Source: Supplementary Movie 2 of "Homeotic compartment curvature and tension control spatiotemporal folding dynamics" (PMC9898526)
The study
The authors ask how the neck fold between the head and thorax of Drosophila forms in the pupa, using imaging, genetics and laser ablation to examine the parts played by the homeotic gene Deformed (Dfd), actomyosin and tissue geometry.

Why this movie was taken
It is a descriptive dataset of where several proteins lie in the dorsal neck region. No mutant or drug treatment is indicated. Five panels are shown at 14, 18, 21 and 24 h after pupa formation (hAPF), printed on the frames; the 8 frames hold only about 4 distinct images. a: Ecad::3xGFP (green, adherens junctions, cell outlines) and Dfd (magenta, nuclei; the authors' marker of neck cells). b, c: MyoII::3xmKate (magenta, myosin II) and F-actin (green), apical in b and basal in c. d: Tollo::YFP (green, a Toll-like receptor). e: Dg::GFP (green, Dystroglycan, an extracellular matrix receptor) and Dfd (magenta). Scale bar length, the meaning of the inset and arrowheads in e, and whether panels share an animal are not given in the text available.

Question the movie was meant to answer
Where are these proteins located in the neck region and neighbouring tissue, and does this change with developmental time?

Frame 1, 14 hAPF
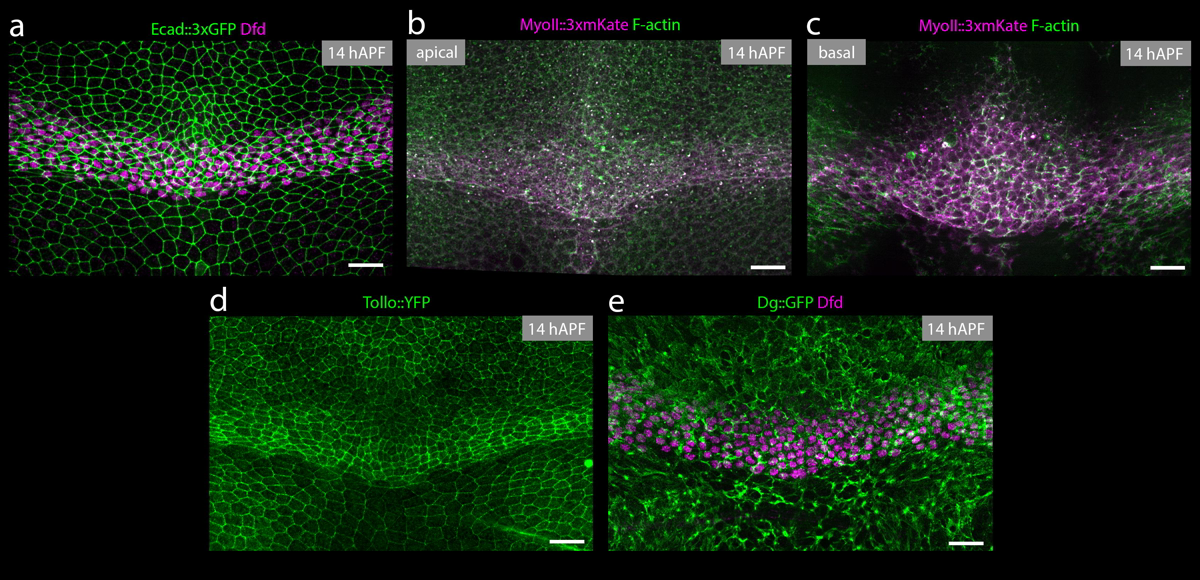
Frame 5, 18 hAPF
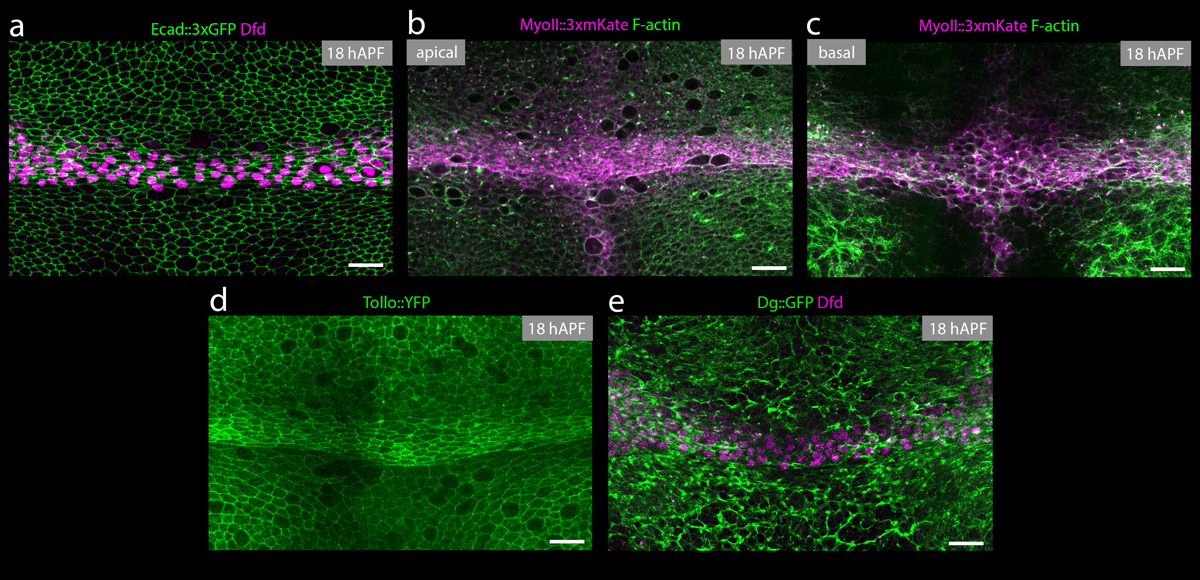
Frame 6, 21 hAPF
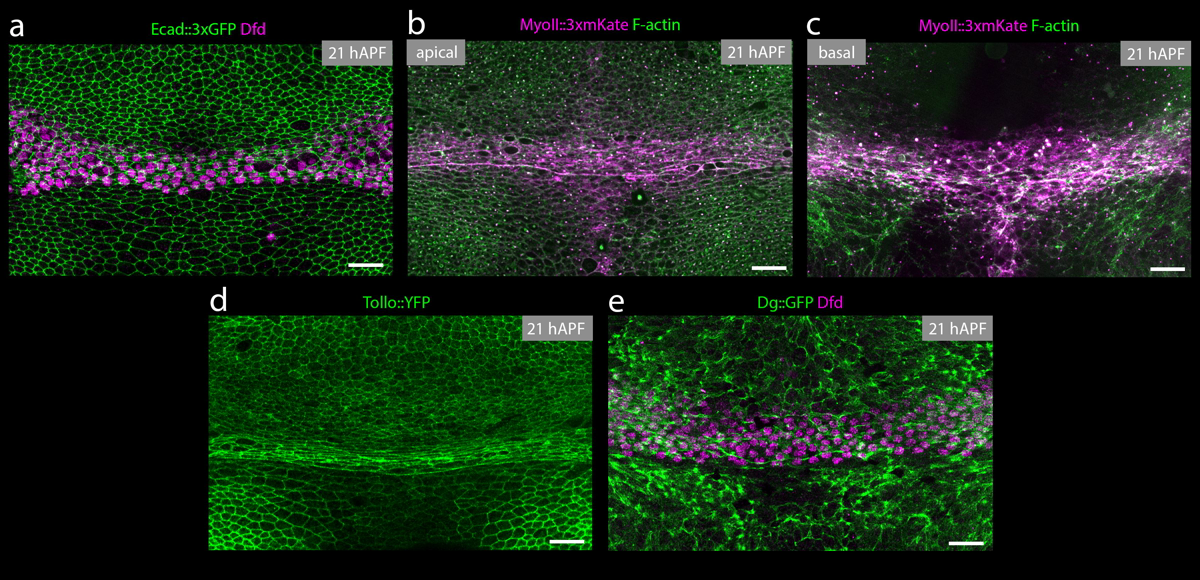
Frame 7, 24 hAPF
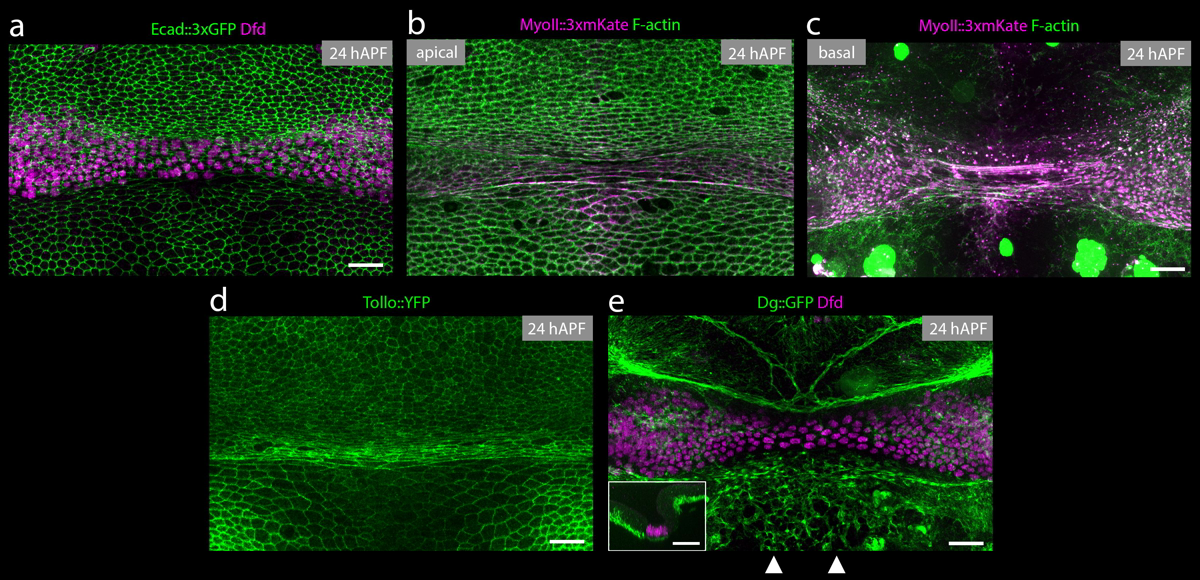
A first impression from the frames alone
The midline myosin stripe meets the neck at the apex of its bow and fades basally by the time the bow has reversed. Seen: at 14 hAPF the neck band points toward the thorax at the midline, where a myosin stripe continues into the thorax. At 21 hAPF the basal stripe forms an actin- and myosin-rich T-junction with the neck strands. At 24 hAPF the basal stripe is dim and punctate, and the thorax border of the neck arches toward the head. Inference: the stripe could be a lengthwise tether, perhaps a left-right fusion seam, that holds the midline neck back and delays its alignment. Its weakening could let tension along the neck straighten the band and fold it in. The stages may be different animals, so the order is not proven.

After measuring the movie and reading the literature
Midline myosin stripe real; tether role unsupported
A stripe of the motor protein myosin runs along the midline of the fly pupa's thorax up to the future neck, but nobody has cut the stripe itself, and the timing and the authors' cuts elsewhere in the thorax give no support to the idea that it holds the neck back.

What is missing comes first. I found no report of anyone cutting this stripe, measuring recoil on it at 14-21 h, or filming myosin and the neck border together in one animal. Its cause and mechanical role are untested, and these files cannot test them.

What is seen: a myosin stripe on the thorax midline reaches the neck. It is brighter than every comparison window in 7 of 8 panel-stage images (4 of 4 basal, 3 of 4 apical; apical 14 h fails, z 1.0). It appears in 4 of 4 midline myosin panels of the paper's figures that I viewed, faintly in Fig. 2b. The rear border of the Dfd domain bows toward the thorax at 14 h and toward the head at 24 h in 2 of 2 panels. Each stage is a single still, possibly from a different animal.

The timing is mixed. Most of the bow is gone by 21 h in 2 of 2 panels, when raw basal stripe signal is highest, and in one same-animal film the border looks nearly straight by about 17-18 h (by eye, as my automatic trace failed). That argues against a stripe that must fade before the band straightens. But panel e is still bowed at 18 h, panel a is not monotonic, and the stripe's ratio to its flanks peaks at 18 h rather than 21 h. At 24 h the basal stripe is lowest by all three fixed-row measures, just when the bow reverses, as the reader said. Relative to the neck the apical stripe does not fade. The basal dimming may partly reflect focal plane or animal differences (inference).

The paper's mechanical tests give the tether no support. AP recoil at 22 h is low in thorax (N = 19 apical, 16 basal) and neck (N = 18), although basal thorax recoil is not zero. Severing head and thorax at 17 h (N = 5) did not advance folding, and at 21 h (N = 7) left it normal. A tether that delays folding predicts faster folding. These cuts lie well behind the neck, leave the near stripe intact, and report depth rather than bow; the 17 h cut slowed folding late, and cells near it stretched lengthwise. A local, early effect on the border therefore remains possible.

The nearest paper opened is the source itself, whose images already hold the stripe. Heminotum fusion at 6-8 h APF makes a fusion-line origin plausible but unproven. What is left as new is a rough, single-image description, so interest is low.

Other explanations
1. Lengthwise tether that delays alignment and folding (first reader): about 10%. For: stripe meets the apex of the bow; basal dimming and bow reversal coincide at 24 h. Against: low AP recoil at 22 h, no earlier folding after thorax severing (N = 5, N = 7), most of the bow gone by 21 h in 2 of 2 panels.
2. Local tether shaping the border at 14-17 h but not the fold: about 15%. For: no AP cut reported at this place and time, and the severing lay too far back to exclude it. Against: raw stripe signal at 14 h is low when the bow is largest.
3. 24 h basal dimming entirely from focus, projection or animal differences: about 40%. For: large bright bodies in the 24 h basal thorax suggest a plane below the tissue (inference); Fig. 2b at the same 21 h stage is fainter than movie panel c. Against: raw apical signal also falls somewhat (70.3 to 55.2).
4. Real decline of basal myosin after 21 h: about 45%, overlapping with 3. For: three basal measures are lowest at 24 h in fixed rows. Against: one image per stage.
5. Bow as a mounting or projection effect: about 20%. For: coverslip alters tissue shape, Methods call the boundary 'roughly straight'. Against: bow at 14 h in 2 of 2 Dfd panels and, weaker, in Movie 1.

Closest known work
PMC9898526 (source, opened): nearest. Same stripe in its images, AP recoil measured and thorax severed. Differs: stripe and bow not described in the passages read.
PMC9104307 (opened): heminota meet and fuse at the midline by 6-8 h APF, leading-edge reporter remains there. Differs: earlier, and no 14-24 h myosin stripe or neck in passages read.
PMC4811803 (opened): notum deformation at 14-28 hAPF, symmetric about the midline. Differs: passages read give no midline myosin or neck bow.
PMC12992536 and PMC10022687 (search openings only, not opened): midline compression with cell elimination; myosin at compartment boundaries.
Six searches found no paper naming this stripe in the open set.
Left as new: only a rough stage series of the stripe (one image per stage) and of the bow (two panels).

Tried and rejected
Half-maximum MyoII border tracing caught scale bars or patchy signal; not used for the bow. Edge points of the Dfd border were corrupted by scale bars; only 20%, 50% and 80% points are used. Automatic border tracking in Movie 1 jumped between edges (bow -55 to +66 px), so that film gives no number. Scale-bar detection returned 0. Withdrawn from my first version: 'stripe weakest at 14 h and brightest at 21 h' as a general statement, since it depends on the measure; and the title 'not a tether', which went beyond the tests.

